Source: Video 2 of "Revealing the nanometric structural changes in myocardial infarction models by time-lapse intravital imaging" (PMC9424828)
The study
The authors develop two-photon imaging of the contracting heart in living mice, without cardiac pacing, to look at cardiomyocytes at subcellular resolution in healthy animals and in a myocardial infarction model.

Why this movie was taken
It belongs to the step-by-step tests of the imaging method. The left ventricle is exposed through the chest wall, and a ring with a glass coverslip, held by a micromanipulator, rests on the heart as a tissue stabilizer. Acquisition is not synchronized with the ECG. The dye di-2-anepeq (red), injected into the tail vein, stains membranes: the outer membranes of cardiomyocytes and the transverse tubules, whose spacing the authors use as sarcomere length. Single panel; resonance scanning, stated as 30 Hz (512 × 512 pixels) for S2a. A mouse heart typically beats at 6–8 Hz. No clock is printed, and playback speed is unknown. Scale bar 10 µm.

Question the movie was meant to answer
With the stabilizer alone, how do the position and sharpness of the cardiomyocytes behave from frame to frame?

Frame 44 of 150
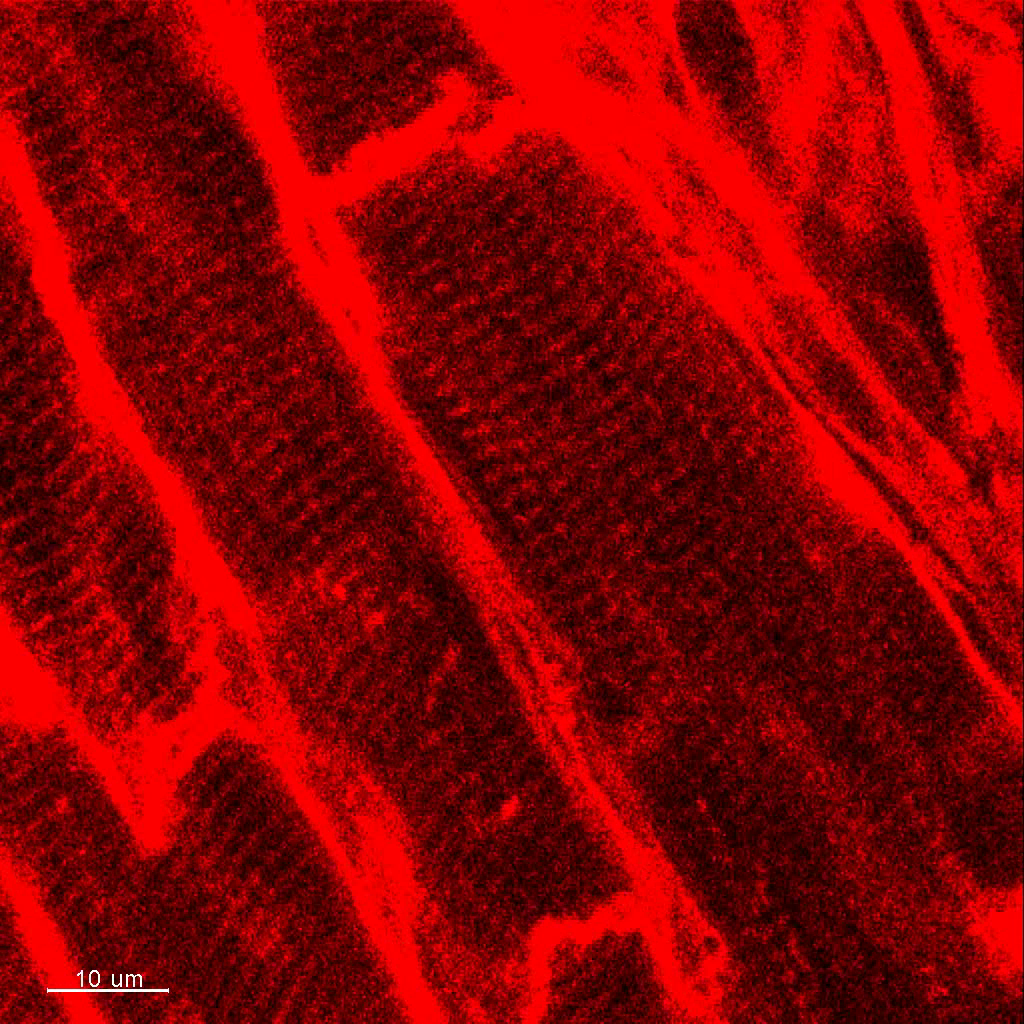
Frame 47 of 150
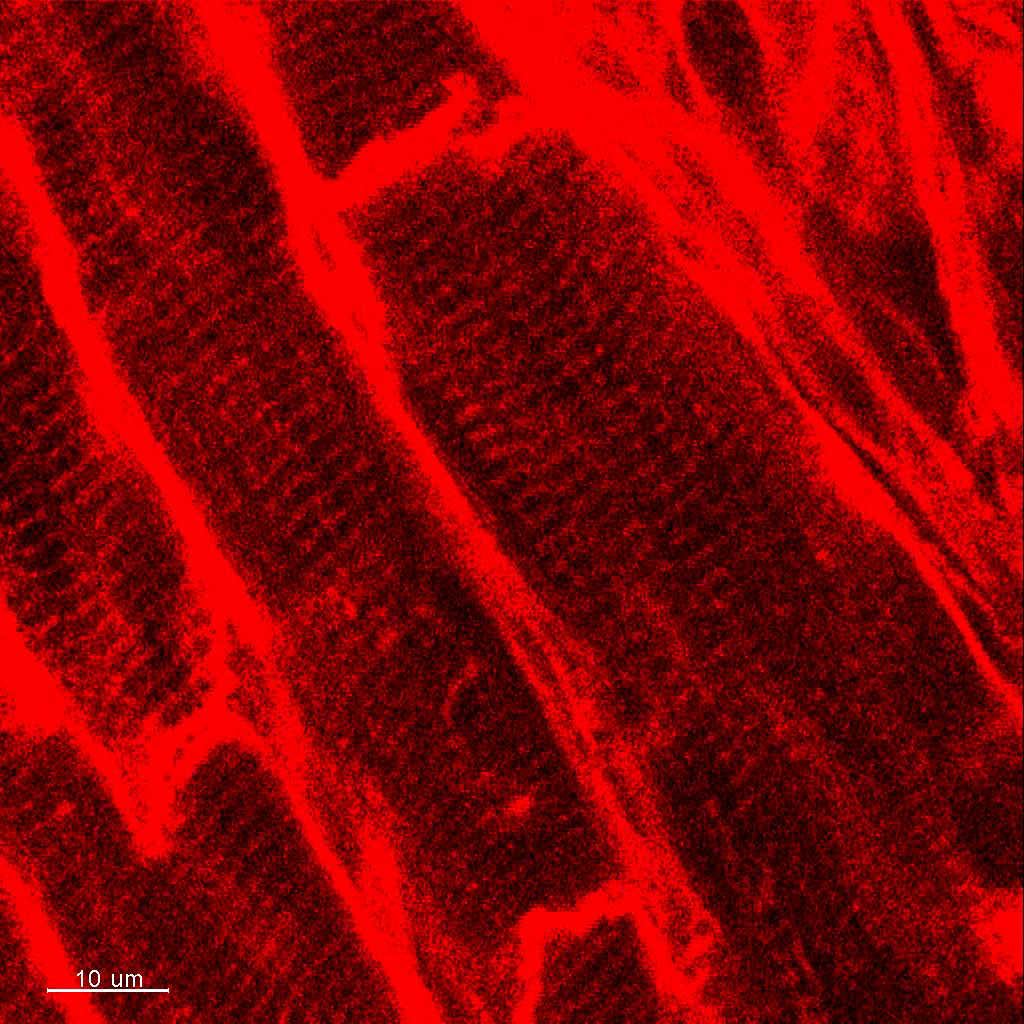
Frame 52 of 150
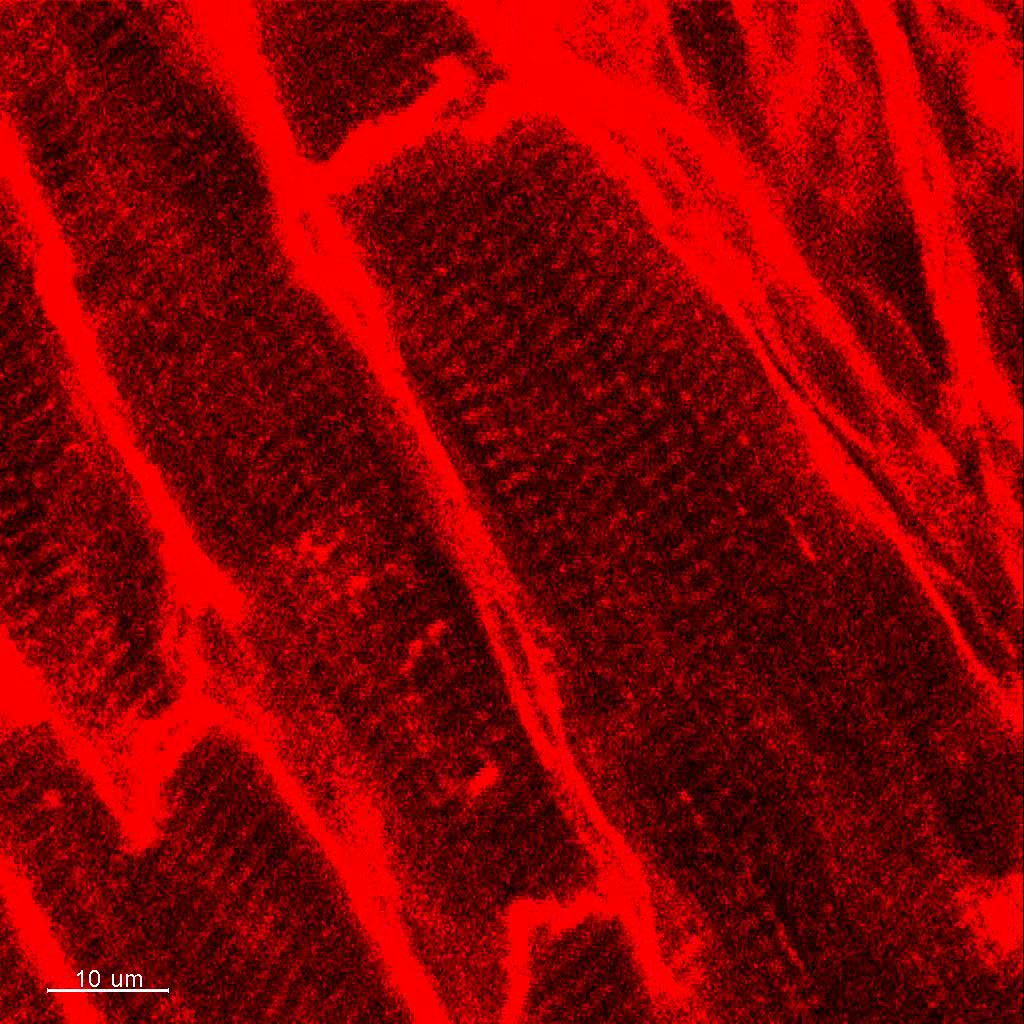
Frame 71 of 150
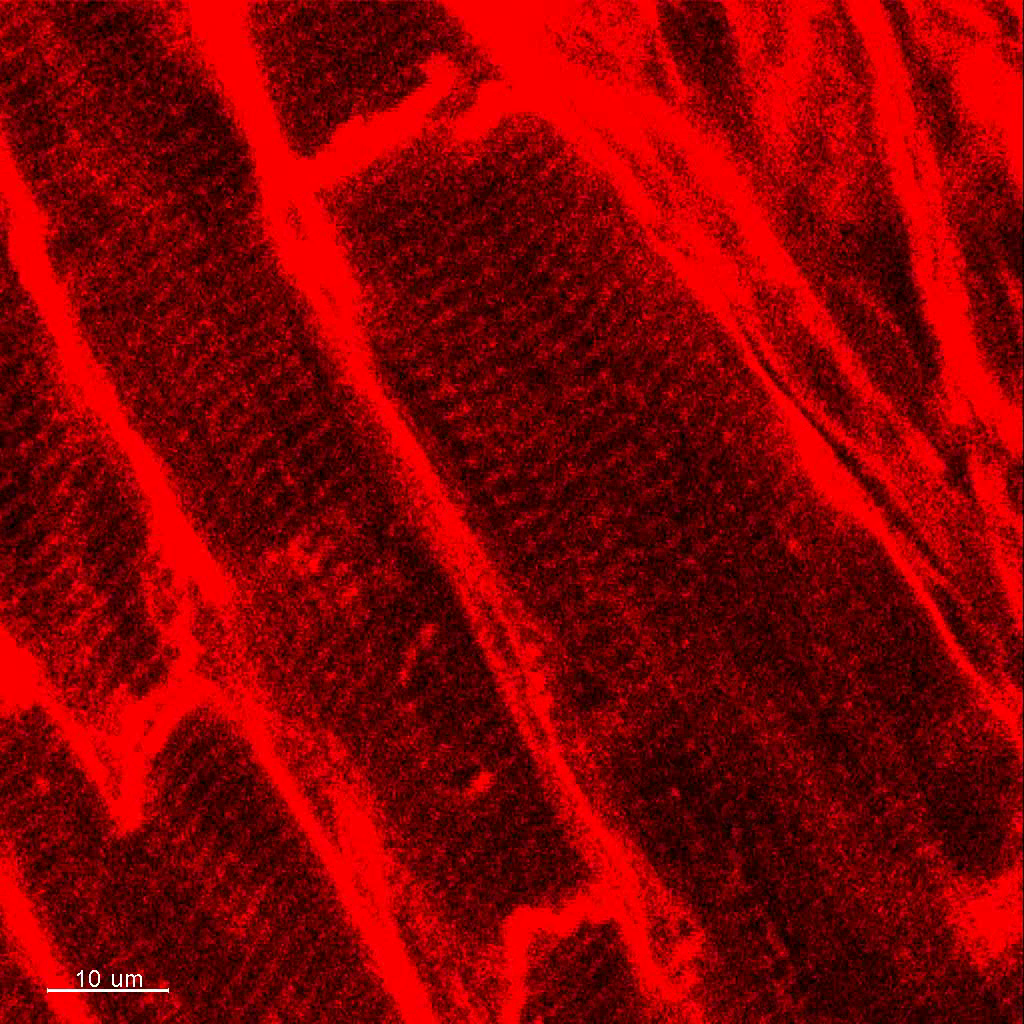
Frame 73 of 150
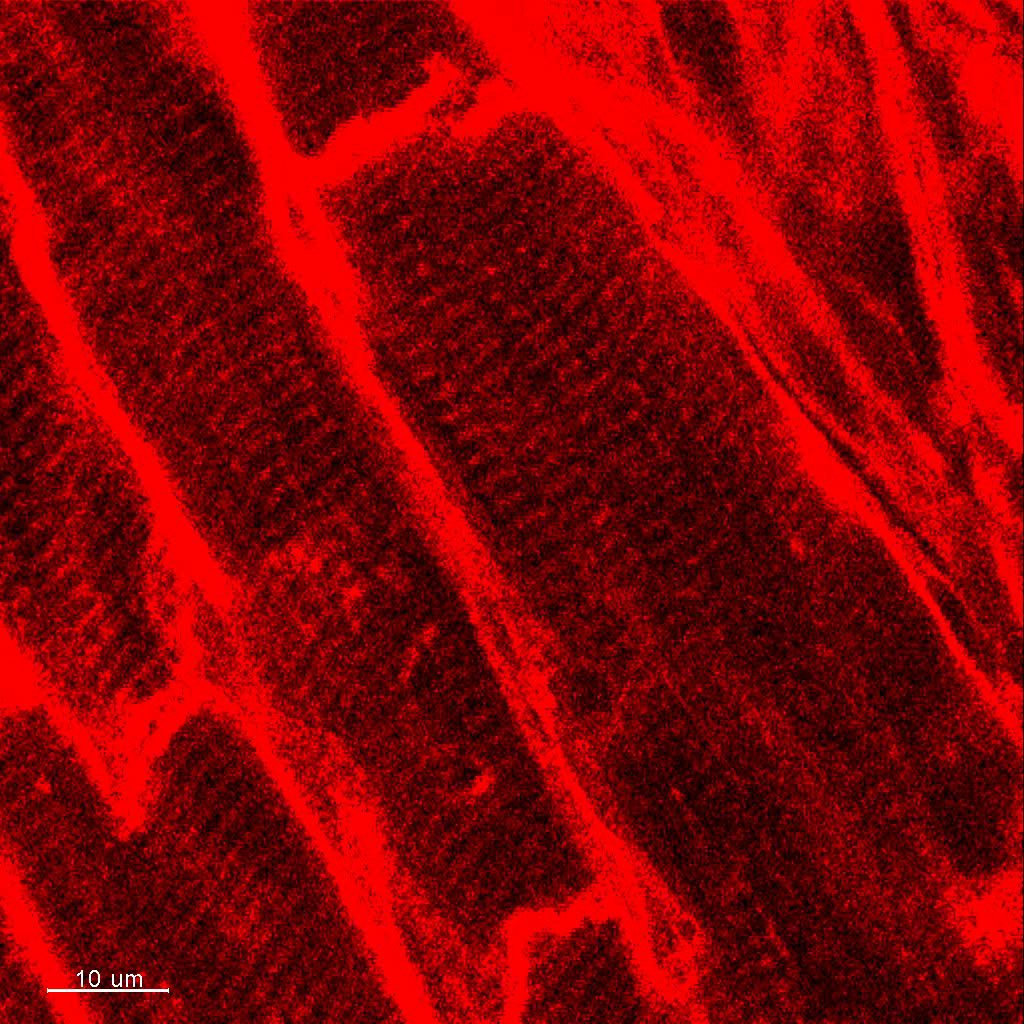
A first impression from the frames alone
One cardiomyocyte carries a travelling band of sarcomere shortening while the central fibre stays at rest length. Seen and measured in the notes: tubule spacing falls from about 2.1 to 1.6-1.7 µm beside the far disc around frames 44-46. The short zone moves up the cell at about 5 µm per frame, reaches the upper end by frames 55-56, and sarcomeres behind it relengthen within two or three frames. The central fibre keeps its spacing. Established: an action potential activates a whole myocyte within milliseconds, so it should not leave a slow band like this. Inference: a propagating intracellular calcium wave, with release and reuptake working well enough for fast relengthening. Nominal 160 µm/s lies in the range quoted earlier for injured perfused rat hearts (PMC9842683), if the rate is truly 30 Hz. The background does not mention such waves, and a membrane dye alone would be reporting one in a living ventricle.

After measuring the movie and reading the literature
A contraction wave crawls along one heart cell
In one movie of a mouse heart, a narrow band of shortening and bulging travels once along one muscle cell, and a second cell shortens a few frames later, while the central fibre keeps its length; a calcium wave is the likely but unmeasured cause.

The cause cannot be tested in this movie: there is no calcium signal, no drug, no ECG and no clock, and my attempt to map normal beats in Video3 as a positive control was inconclusive. What follows rests on one band, in one cell, in one movie.

A heart cell normally shortens all at once. Here one does not. Between frames 44 and 58 a band of short sarcomeres starts beside the far disc and moves to the upper part of the cell. Spacing falls from about 2.03 µm to 1.57-1.81 µm and is back within two to four frames. With each position timed by its own scan line the band moves 6.25 µm per frame, or 187 µm/s if 30 Hz holds.

A second measure that does not use the tubules agrees. The borders move apart by about 10-16% in a bulge that travels with the band and then closes. This holds from about 24 µm upward; nearer the disc the width was already raised before the band and some values are missing. Tilt would lengthen apparent spacing, and field motion would affect the central fibre, whose median stays within 1.2% in all 150 frames.

Of six cells or regions measured, two shortened. The second, at the far left, shortens by about 20% at frames 53-57; too little of it is visible to call that a wave. The central fibre never shortens with a beat, although the paper gives about 15% in sham mice. At 60 bpm the paper plots only about 3.5%, so the heart may have been slow or failing; "living ventricle" needs that caution.

The best explanation is an intracellular calcium wave (inference, about 85%, for that one cell). In injured perfused rat hearts such waves run at 117.8 ± 23.2 µm/s, with contraction, and do not enter neighbours (PMC9842683). Against a simple match: the speed here is about 3 SD higher, each cell fires once rather than 131 times a minute, and two cells shorten close in time. A 5% stretch of the same cell end at frames 31-34 leaves room for a mechanical trigger.

The source paper uses the movie as a stabilization test and describes synchronized shortening; no wave was found in the text, in Figures 1, 2 and 4, or in the supplement text. The five other movies opened cannot test it. The kind of event is known from perfused tissue. What may be new is the in situ setting and the sarcomere read-out, with the in vivo literature only partly readable.

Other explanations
(1) Scan distortion or whole-field motion: the jump at frames 47-51 overlaps the band. Against: the band starts before and outlasts the jump, the central fibre keeps its spacing, and jumps at frames 74, 113 and 139 give no band. <2%.
(2) Tilt or focus change: for sheet-like tubule planes tilt can only increase apparent spacing (geometry), and it would not make a travelling bulge. <2%. The slow late shift after frame 90 may well be focal drift.
(3) FFT artefact: some windows do mis-lock, but the band is ordered over about 70 µm and border width confirms it above 24 µm. <1%.
(4) Ordinary beat seen through slow scanning: scan-line times were corrected; the wave takes 12-13 frames and the central fibre stays still. <2%.
(5) Passive squeeze or pull by an out-of-plane neighbour: could explain the 5% stretch at frames 31-34, hardly 20% shortening travelling at constant speed. About 5%.
(6) Calcium wave triggered by stretch, a neighbouring cell or laser damage rather than spontaneous: same wave, different trigger; not separable here.
(7) Frames gated one per heartbeat, so real speed about 40 µm/s: contradicts the legend, and a wave should not survive a dozen systoles. About 3%.

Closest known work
Nearest opened: PMC9842683 (opened by passages): fluo-4 confocal in saponin-treated perfused rat heart; calcium waves with oscillatory contractions, asynchronous among myocytes, 117.8 ± 23.2 µm/s, not entering neighbours, unresponsive to stimulation. Same: intracellular, similar order of speed, visible contraction. Different: rat, ex vivo, chemical injury, 131 waves/min, calcium measured. Left as new: one event in an in situ mouse ventricle, read as sarcomere spacing and cell width. It cites Kaneko 2000 (three types of calcium wave in perfused rat heart), known here only as a reference.
PMC6079295 (opened by passages): GCaMP6f in the beating mouse heart at 30 frames/s with a stabilizer; the wave search returned only references. Same preparation type; no wave report in those passages.
PMC4422017 (opened by passages): tubule imaging in perfused hearts; no contraction wave in those passages.
PMC4290493 (not opened; abstract): dyssynchronous calcium transients between neighbouring cells of perfused mouse heart with a membrane dye; not waves of shortening.
PMC4692490 (in vivo sarcomere imaging in mouse): not available, so prior in vivo reports cannot be excluded.

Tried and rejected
Duplicate or spliced frames, field motion, scan shear, focus tilt and FFT failure were each checked and rejected as cause of the band. The bulge of up to 30% beside the disc is withdrawn as evidence: widths there were already raised before the band. The slow shift of mid-cell spacing towards 1.85 µm after about frame 100 was set aside as probable focal drift, not proven. A Video3 map of normal beats as positive control was inconclusive; 332 of its successive frames are near-duplicates. The period of the field jumps (about 26 frames, small ones near half that) fits neither 6-8 Hz beats nor exactly the 120/min ventilator of the surgical protocol and is unexplained. The first spacing map crashed and was rerun.

